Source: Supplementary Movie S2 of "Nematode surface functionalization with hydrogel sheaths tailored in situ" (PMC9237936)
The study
The authors treat living nematodes so that a hydrogel is made directly on their cuticle. Worms are first soaked in horseradish peroxidase linked to a lipid-like membrane anchor (BAM-HRP), then in a polymer carrying phenol groups plus a low dose of hydrogen peroxide, which the enzyme uses to cross-link the polymer. They then test how treated worms behave.

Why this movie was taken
It belongs to the tests of worm locomotion after coating. It shows wild-type (N2) Caenorhabditis elegans treated with alginate-phenol labelled with aminofluorescein (Alg-Ph-AF), on an agar plate. Single panel, fluorescence only: green reports the labelled alginate, not a protein made by the worm. Scale bar 100 µm. No clock is printed, and the frame interval and worm stage are not stated for this movie; many frames are repeats. The file's caption is empty, so it was matched by file order and the green fluorescence.

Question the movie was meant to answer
Where is the green label while a treated worm moves, does its distribution change, and how does the worm move?

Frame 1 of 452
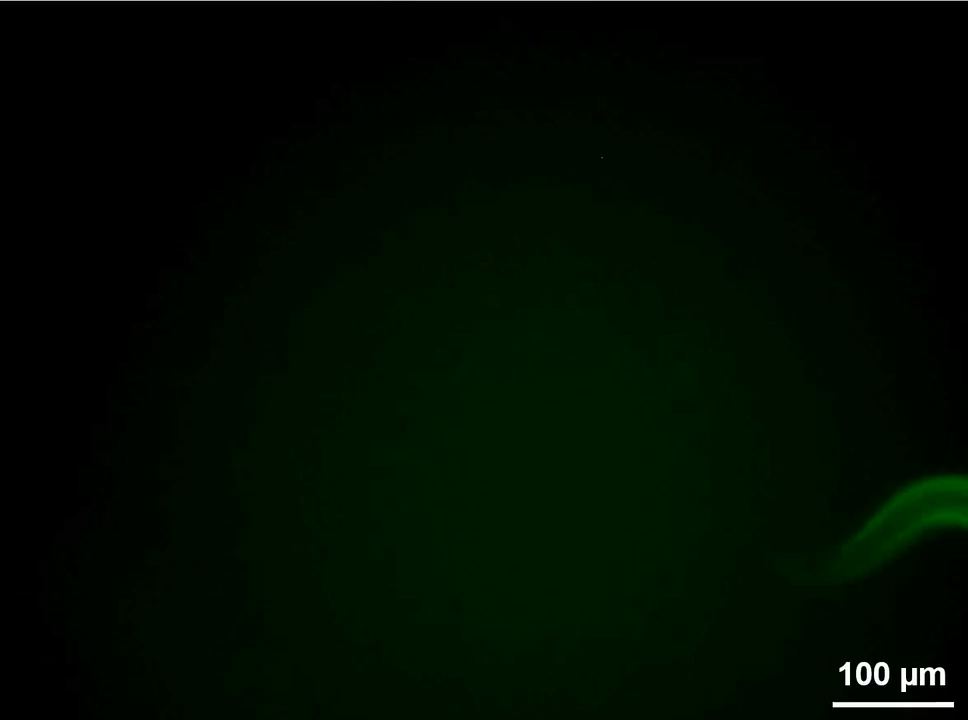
A living C. elegans moves on agar by bending its body in dorsoventral waves: motor neurons contract the body-wall muscles on one side while relaxing those on the other, and internal pressure against the elastic cuticle turns this into undulation. The cuticle, a collagen-rich layer secreted by the hypodermis, carries a thin lipid- and glycoprotein-rich surface. The treatment uses that surface: the lipid-like anchor should hold peroxidase there, and the enzyme, fed low peroxide, couples the polymer's phenols into a gel where it sits. The experiment asks whether this alginate sheath stays on a bending body and lets the worm crawl.

At the start, only one end of the worm lies in view, its body already held in a smooth curve, as expected of a crawling animal, though one frame cannot show motion. Alginate label is stronger along both flanks than down the midline, as expected of a shell seen edge-on, which supports a surface coat over label filling the gut or body cavity. The label fades toward the tapered tip; the coat may be thinner there, or the tip may be out of focus or less brightly lit. Whether this is head or tail is not yet clear. The agar shows no distinct shed gel, only a diffuse glow that probably comes from the illumination.

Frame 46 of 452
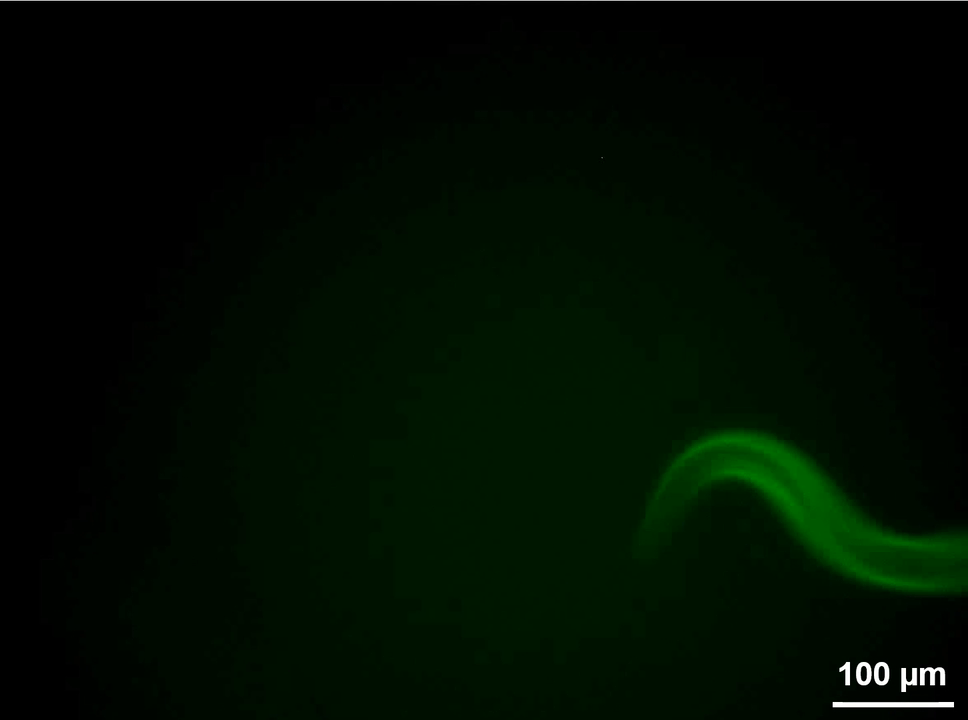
The coated worm is crawling into view, its leading end swinging first to one side and then to the other while more body follows. This is the alternating dorsal and ventral muscle contraction expected of crawling, so the sheath is compliant enough to permit it. The tip has advanced by roughly 115 µm, but repeated frames give only a few distinct postures and no speed. The bend behind the tip now lies farther back along the body, as expected of a wave travelling tailward and driving the animal forward. The leading end is therefore probably the head, though a reversal would also put the tail in front.

Alginate label stays on both flanks through opposite bends, with no visible gap or peeling, which supports a coat attached to the cuticle. The tip remains faint even nearer the centre of the background glow, weakening the dim-illumination explanation; thinner coating or defocus remains possible. The brighter body could likewise reflect better focus or lighting rather than added gel.

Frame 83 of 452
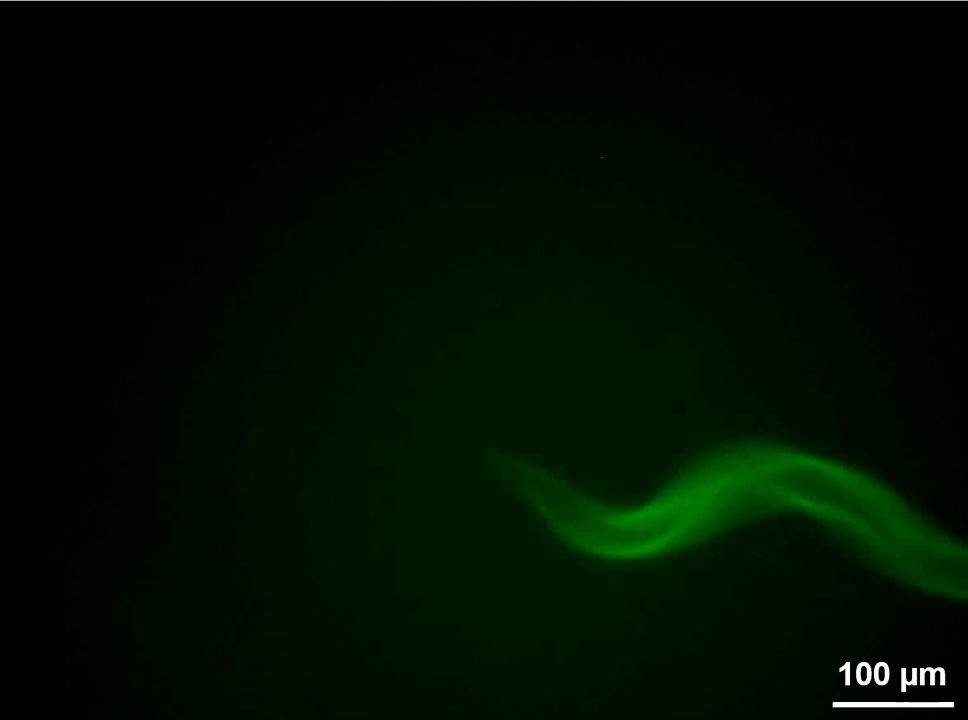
The worm keeps crawling with this end leading: its tip swings to the opposite side and lands about 135 µm away. A new bend forms behind the tip, near where the tip lay before. The older bend shifts only about 20–50 µm rearward on the agar while the body slides forward through it, putting it roughly 165 µm farther back along the body. This is a muscle wave travelling tailward and pushing the flanks against the agar, probably in a shallow groove as in uncoated worms. The sheath has not abolished that grip, but the bend does not hold its place, so part of the wave is already lost as slip unless the plate moved. Without timing, speed remains unknown.

Alginate label stays along the body through the reversed bend, with no glowing trail where the worm just lay, so there is no visible shedding. At the bends the two bright lines run near the edges, about 25–33 µm apart. Between the bends they close in on the midline, inside a dimmer margin, and the glowing outline widens there by about 10 µm. A body does not thicken like that from one bend to the next, so sideways movement during the exposure is the likeliest cause. Internal fluorescence cannot be excluded. The tip is still faint.

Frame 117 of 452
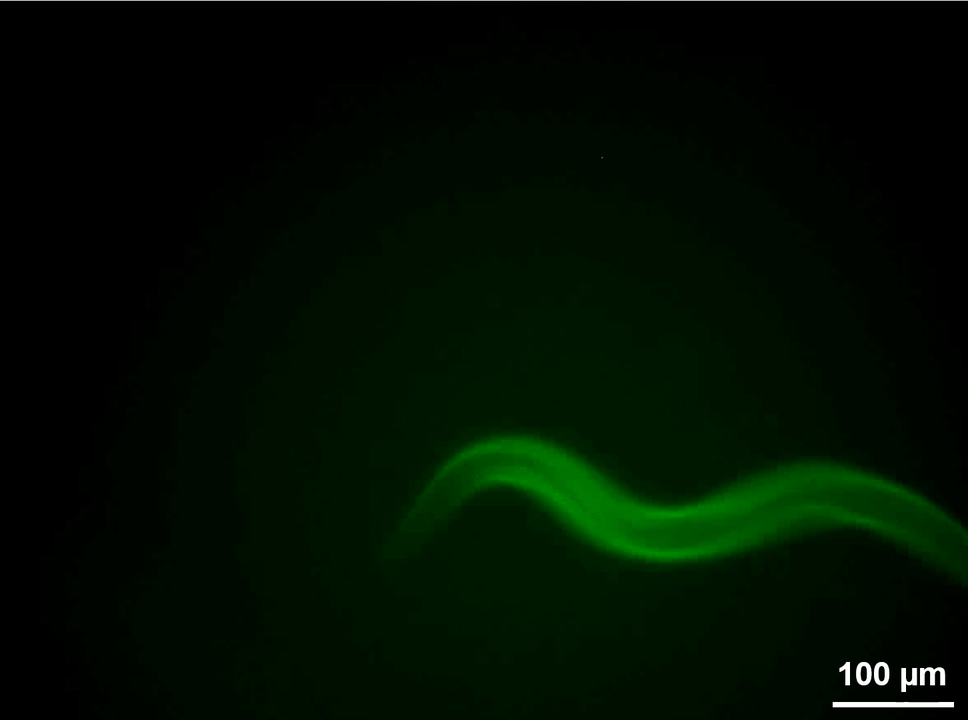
The coated worm is still crawling with the same end leading: its tip has swung to the opposite side again and lies about 120 µm from its last position. A fresh bend now sits about where the tip was, so the wave probably still starts at the front and is passed along the body by alternating muscle contraction. The two older bends have both moved roughly 40 µm rearward on the agar, while the first is about 160 µm farther from the tip. Part of the backward wave was therefore probably lost as slip again, unless the plate moved. Without an uncoated control, the gel cannot be blamed.

Alginate label follows all three bends on both flanks, with no gap, loose flap or trail. Body that lay between two bends before, with its lines close to the midline, is now partly in the second bend, where the lines lie about 32 µm apart near the edges and the outline is narrow again. That change favours motion blur over dye fixed inside this stretch. Inset lines still appear on the slope just ahead of it, so their cause there is not settled. The tip is still dim.

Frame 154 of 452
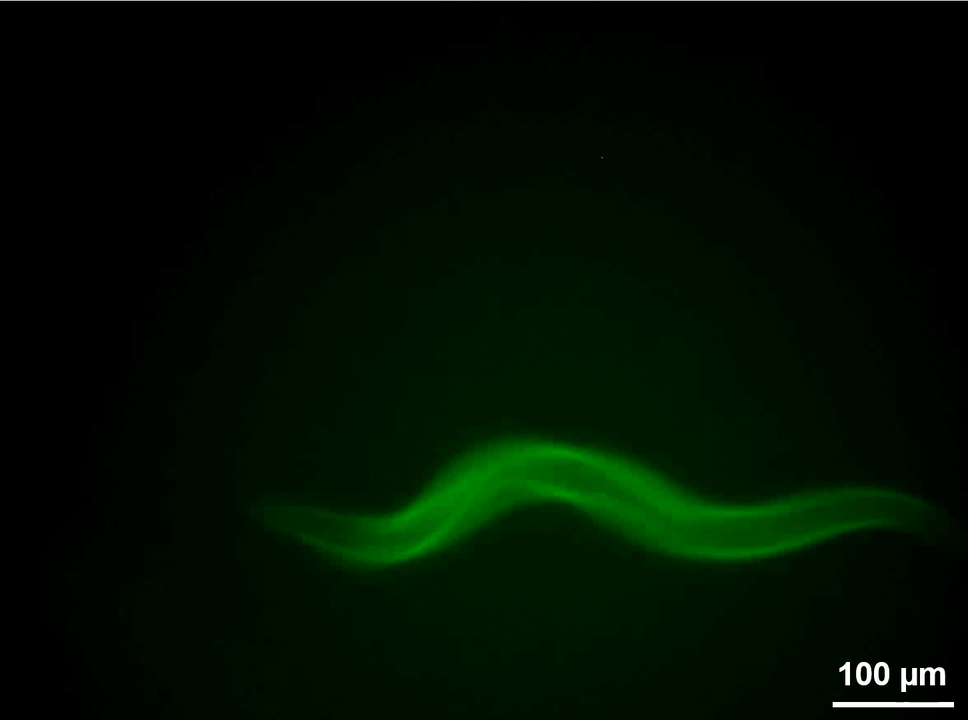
The coated worm completes another half-cycle of crawling: its leading tip swings to the opposite side and advances about 115 µm, while a new bend forms just behind it. With almost the whole body now in view, the wave reaches the rear and no coated stretch is seen to stay straight. The rearmost bend is shallow, probably because the wave is running out at the tapered end. The older bends again shift about 30–50 µm rearward on the agar, so slip persists. The tail tip reaches the edge of view, so the advance of the whole body cannot be judged from it yet.

The visible body is roughly 600 µm long, suggesting a late larva rather than a full-sized adult. Alginate label runs along nearly all of it and fades at both ends. This could mean thinner coating on the tapered tips, though both also lie away from the best-lit centre. Inset lines reappear on sloping stretches between bends, and there the outline is again about 10 µm wider than at the bends, so sideways motion smearing the outline probably accounts for much of the pattern, although internal dye remains possible. No trail marks the vacated agar.

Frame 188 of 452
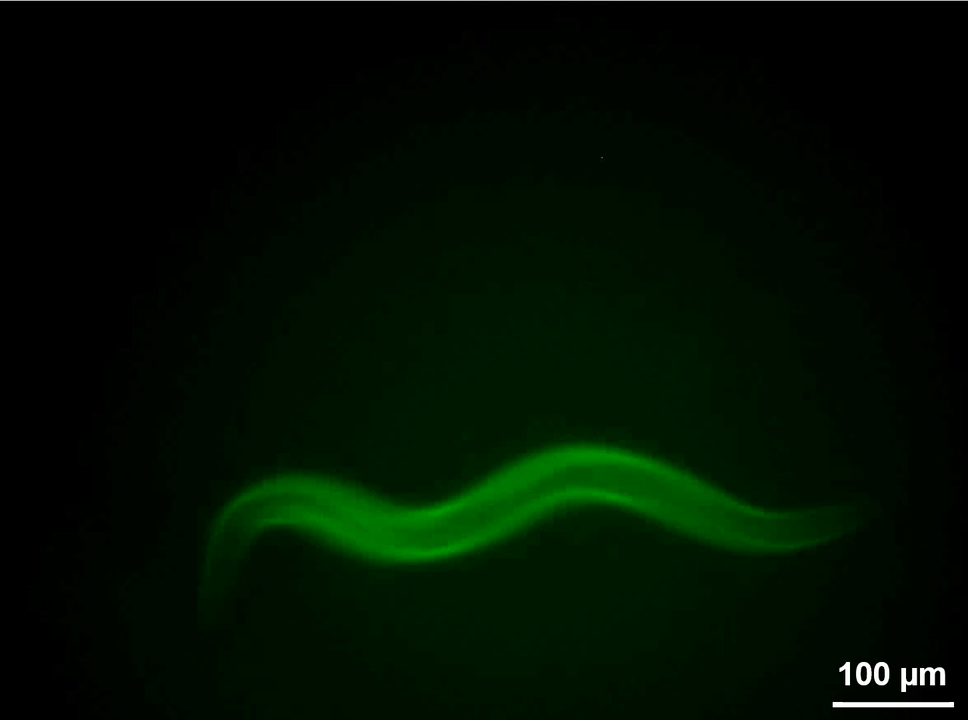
The coated worm is still crawling forward: its leading tip swings to the opposite side and turns almost at right angles to its path, with a new bend behind it. This deep head bend could begin a turn or simply be a large steering swing; either way, the sheath lets the front flex sharply. The three older bends shift about 30–40 µm rearward on the agar while the tail advances about 80 µm. Slip is therefore a substantial share of the wave, though well short of the advance; plate motion cannot be excluded.

The whole worm is now visible, about 650 µm along its midline, consistent with roughly the L4 stage. Alginate label remains continuous through every bend, with no trail. The faint tail tip lies where a brighter stretch of body lay before, so uneven lighting cannot explain its dimness; a narrower body, less gel or defocus could. Lines still close in on the midline a little behind the head. The stretch just behind that, inset one half-cycle ago, now carries its lines near the edges in a narrower outline, so most of this inner pattern depends on posture or motion rather than on dye fixed in place.

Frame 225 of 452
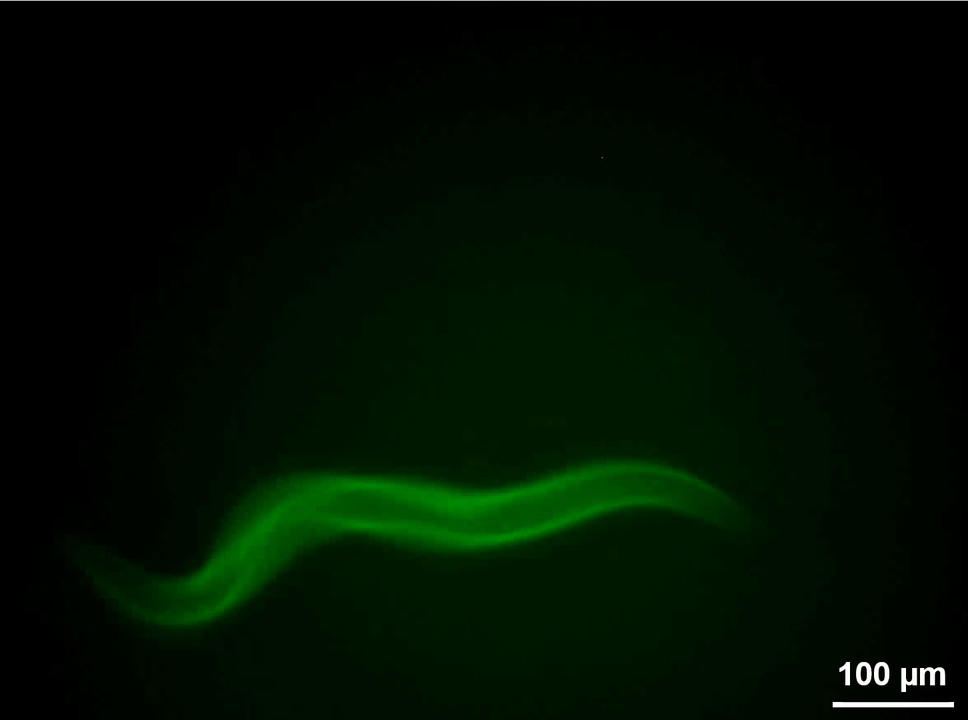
The coated worm turns its deep head bend into another forward half-cycle rather than a sharp turn: the leading tip swings back and advances about 130 µm, leaving a bend close to where the tip had been. The swing was therefore probably steering within ordinary crawling. The tail advances about 90 µm while the older bends drift roughly 40–55 µm rearward on the agar, so thrust still exceeds apparent slip. The former rearmost bend has run out at the tail.

Bends near the head are now deep and those from midbody back shallow. In uncoated worms, undulation also tends to weaken tailward, so this need not mean a stiff sheath.

Alginate label stays unbroken, with no trail on the vacated agar. Midbody label again follows both flanks, favouring a coat. Behind the deep head bend the lines close in on the midline and the outline swells to about 65 µm, including body that was about 50 µm wide with its lines near the edges one half-cycle ago. Sideways motion during the exposure explains that swelling better than roll, a fold or internal dye. One short stretch nearer the head has been inset repeatedly, so dye there is not excluded.

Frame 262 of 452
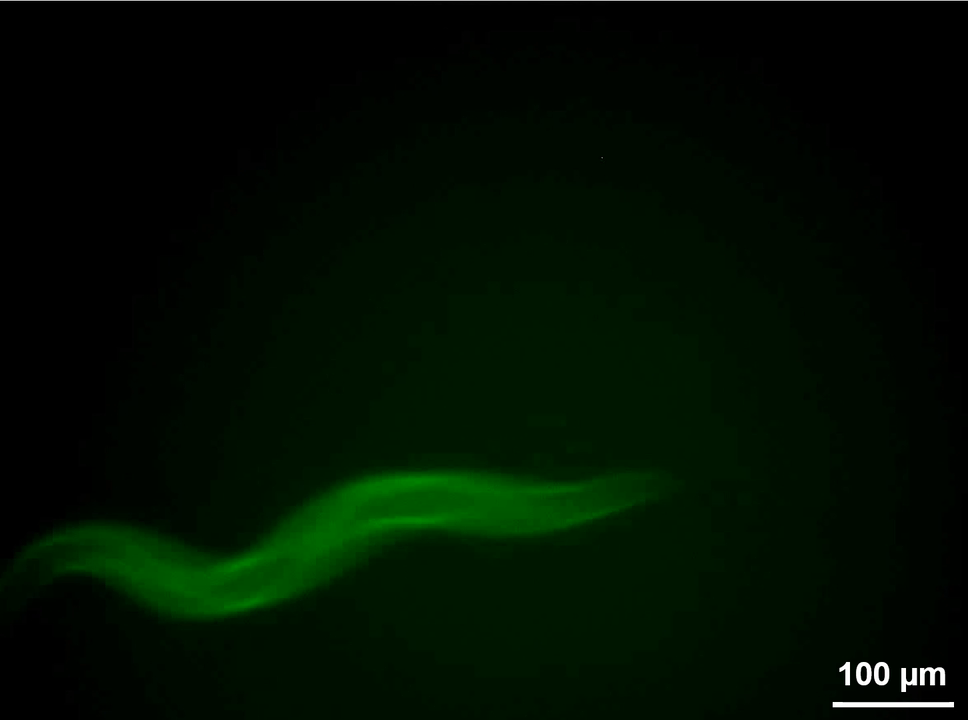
The coated worm completes another forward half-cycle: its head swings back the other way to the edge of view, and a new bend forms near where the tip had lain. The tail advances about 65 µm while older bends shift roughly 35–70 µm rearward on the agar, so over this interval advance and slip are comparable. Those unequal shifts argue against plate motion alone. The bend behind the head has passed toward midbody and the slope after it has become longer and gentler, as expected if undulation weakens tailward; this does not by itself show that the gel resists bending.

Alginate label remains continuous, with no visible trail. The fine lines in the bend behind the head are about 31 µm apart, the same spacing as the flank lines elsewhere, so they are probably the coat's two edges. That stretch was inset and swollen a half-cycle ago. The slopes on either side now have blended lines and an outline 60–68 µm wide, as sideways-motion blur predicts. This weakens the case for internal dye in most of the anterior body without excluding it. The tail is still faint.

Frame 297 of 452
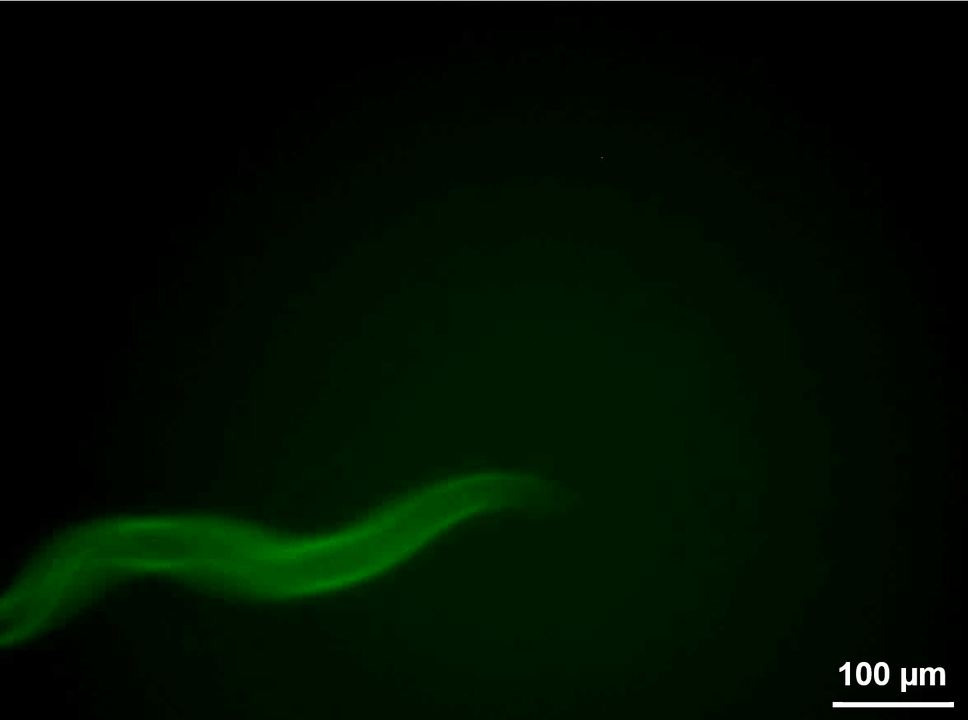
The coated worm keeps crawling forward and carries its head out of view, while a new bend begins to form at the edge where the body leaves the frame. The tail advances about 85 µm and the rearmost bend runs out at its tip, as expected of a wave still passing from head to tail. The three bends that can be followed drift roughly 50–70 µm rearward on the agar, so slip remains substantial, though propulsion continues. Ordinary crawling on agar is described as nearly slip-free (PMC2430527). In the study's companion movie, bends drift far less relative to the advance in both an uncoated and a coated adult. A coat therefore need not cause this much slip, and this plate or this smaller worm may grip poorly.

Alginate label now follows both edges of the sloping rear body closely, which favours a surface coat there and shows that slopes do not always have inset lines. Farther forward, lines blend where the outline is wide and separate where it is narrow, again favouring motion blur; internal dye is not excluded. The tail tip stays faint even in the best-lit area, leaving narrowness, thinner gel or defocus as likelier causes. No label trail marks the vacated agar.

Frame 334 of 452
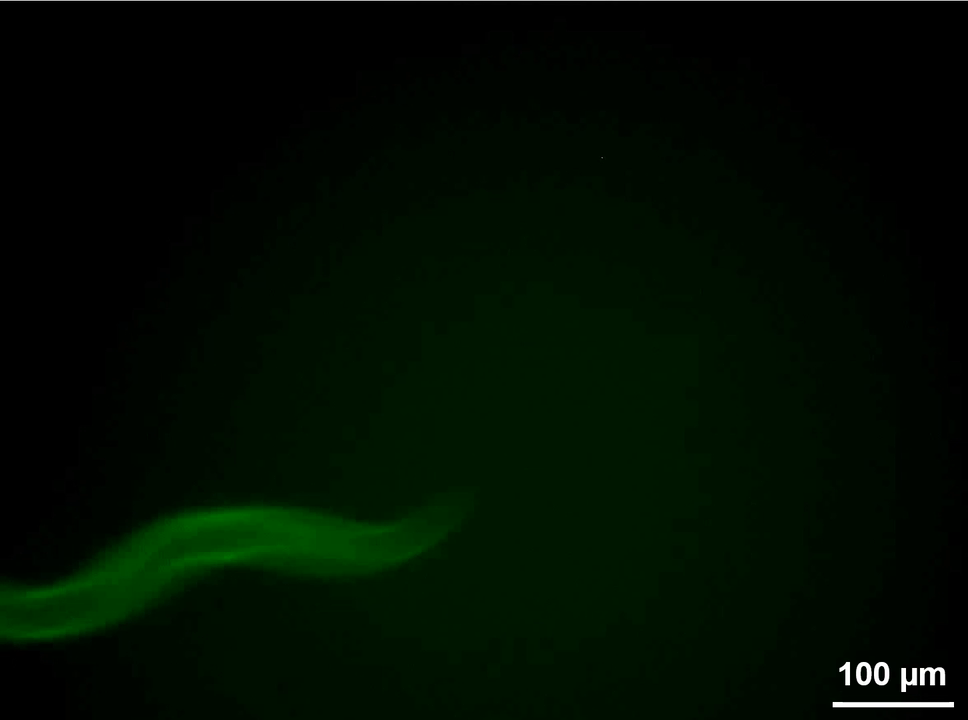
The coated worm makes another forward half-cycle with its head still out of view. The tail advances about 80 µm and bends to the opposite side as the rearmost bend runs out at its tip. The bend that was farther forward is now about 150 µm nearer the tail tip along the body, so the muscle wave still travels through the coated rear. The two bends that can be followed also drift roughly 50–75 µm rearward on the agar, comparable to the tail's advance, so slip remains substantial.

Alginate label stays continuous, with no trail on the vacated agar. Rear body that carried label close to both edges now shows inset streaks on the slope behind the bend, where different body showed them before. This suggests that some streaks depend on posture or motion, favouring blur, roll or folding of the coat over fixed internal dye there; it does not settle the anterior streaks, now out of view. The tail tip remains faint.

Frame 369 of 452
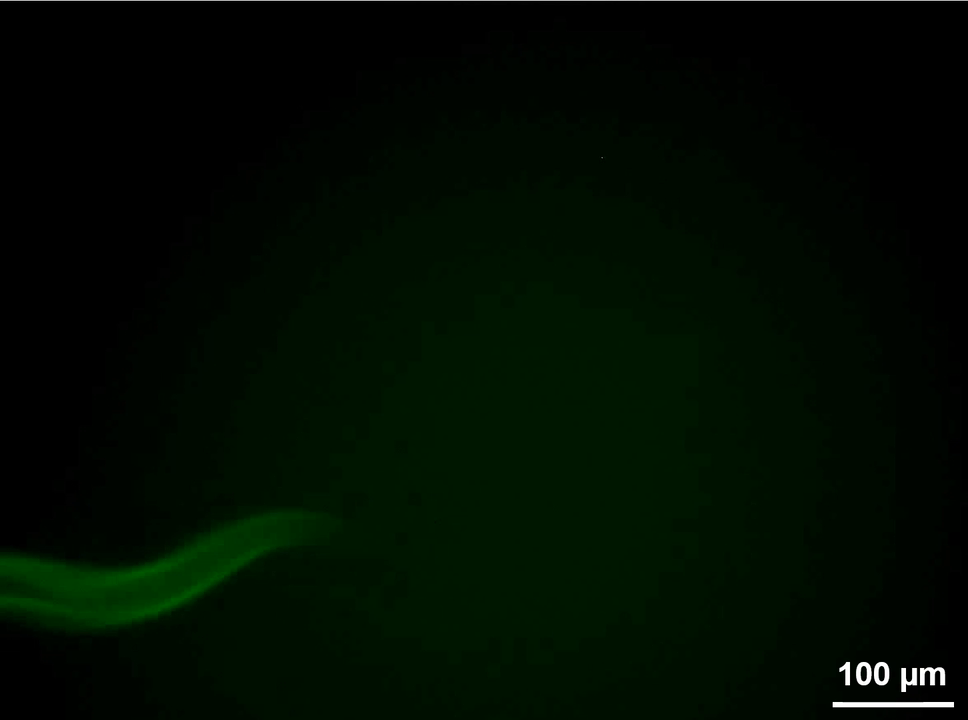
The coated worm goes through another forward half-cycle, pulling its tail about 100 µm farther along its path, while the tail swings to the opposite side as the rearmost bend runs out at its tip. The bend that was ahead of it now lies just in front of the tail, so alternating muscle contraction still drives the wave through the sheathed rear. The two bends that can be followed drift roughly 40–50 µm rearward on the agar, less than the tail's advance, so slip persists but varies between half-cycles. The faint tip makes its advance approximate.

Alginate label now follows both edges of the sloping rear body, much of which showed inset streaks before, and its outline has narrowed by about 8–10 µm, again favouring motion blur there. Farther forward, near the edge of view, an inset line lies in body that carried its lines near both edges in several earlier half-cycles, so this too probably follows posture or motion rather than fixed dye. The rear looks dimmer, probably because it has left the best-lit area; no trail suggests lost gel.

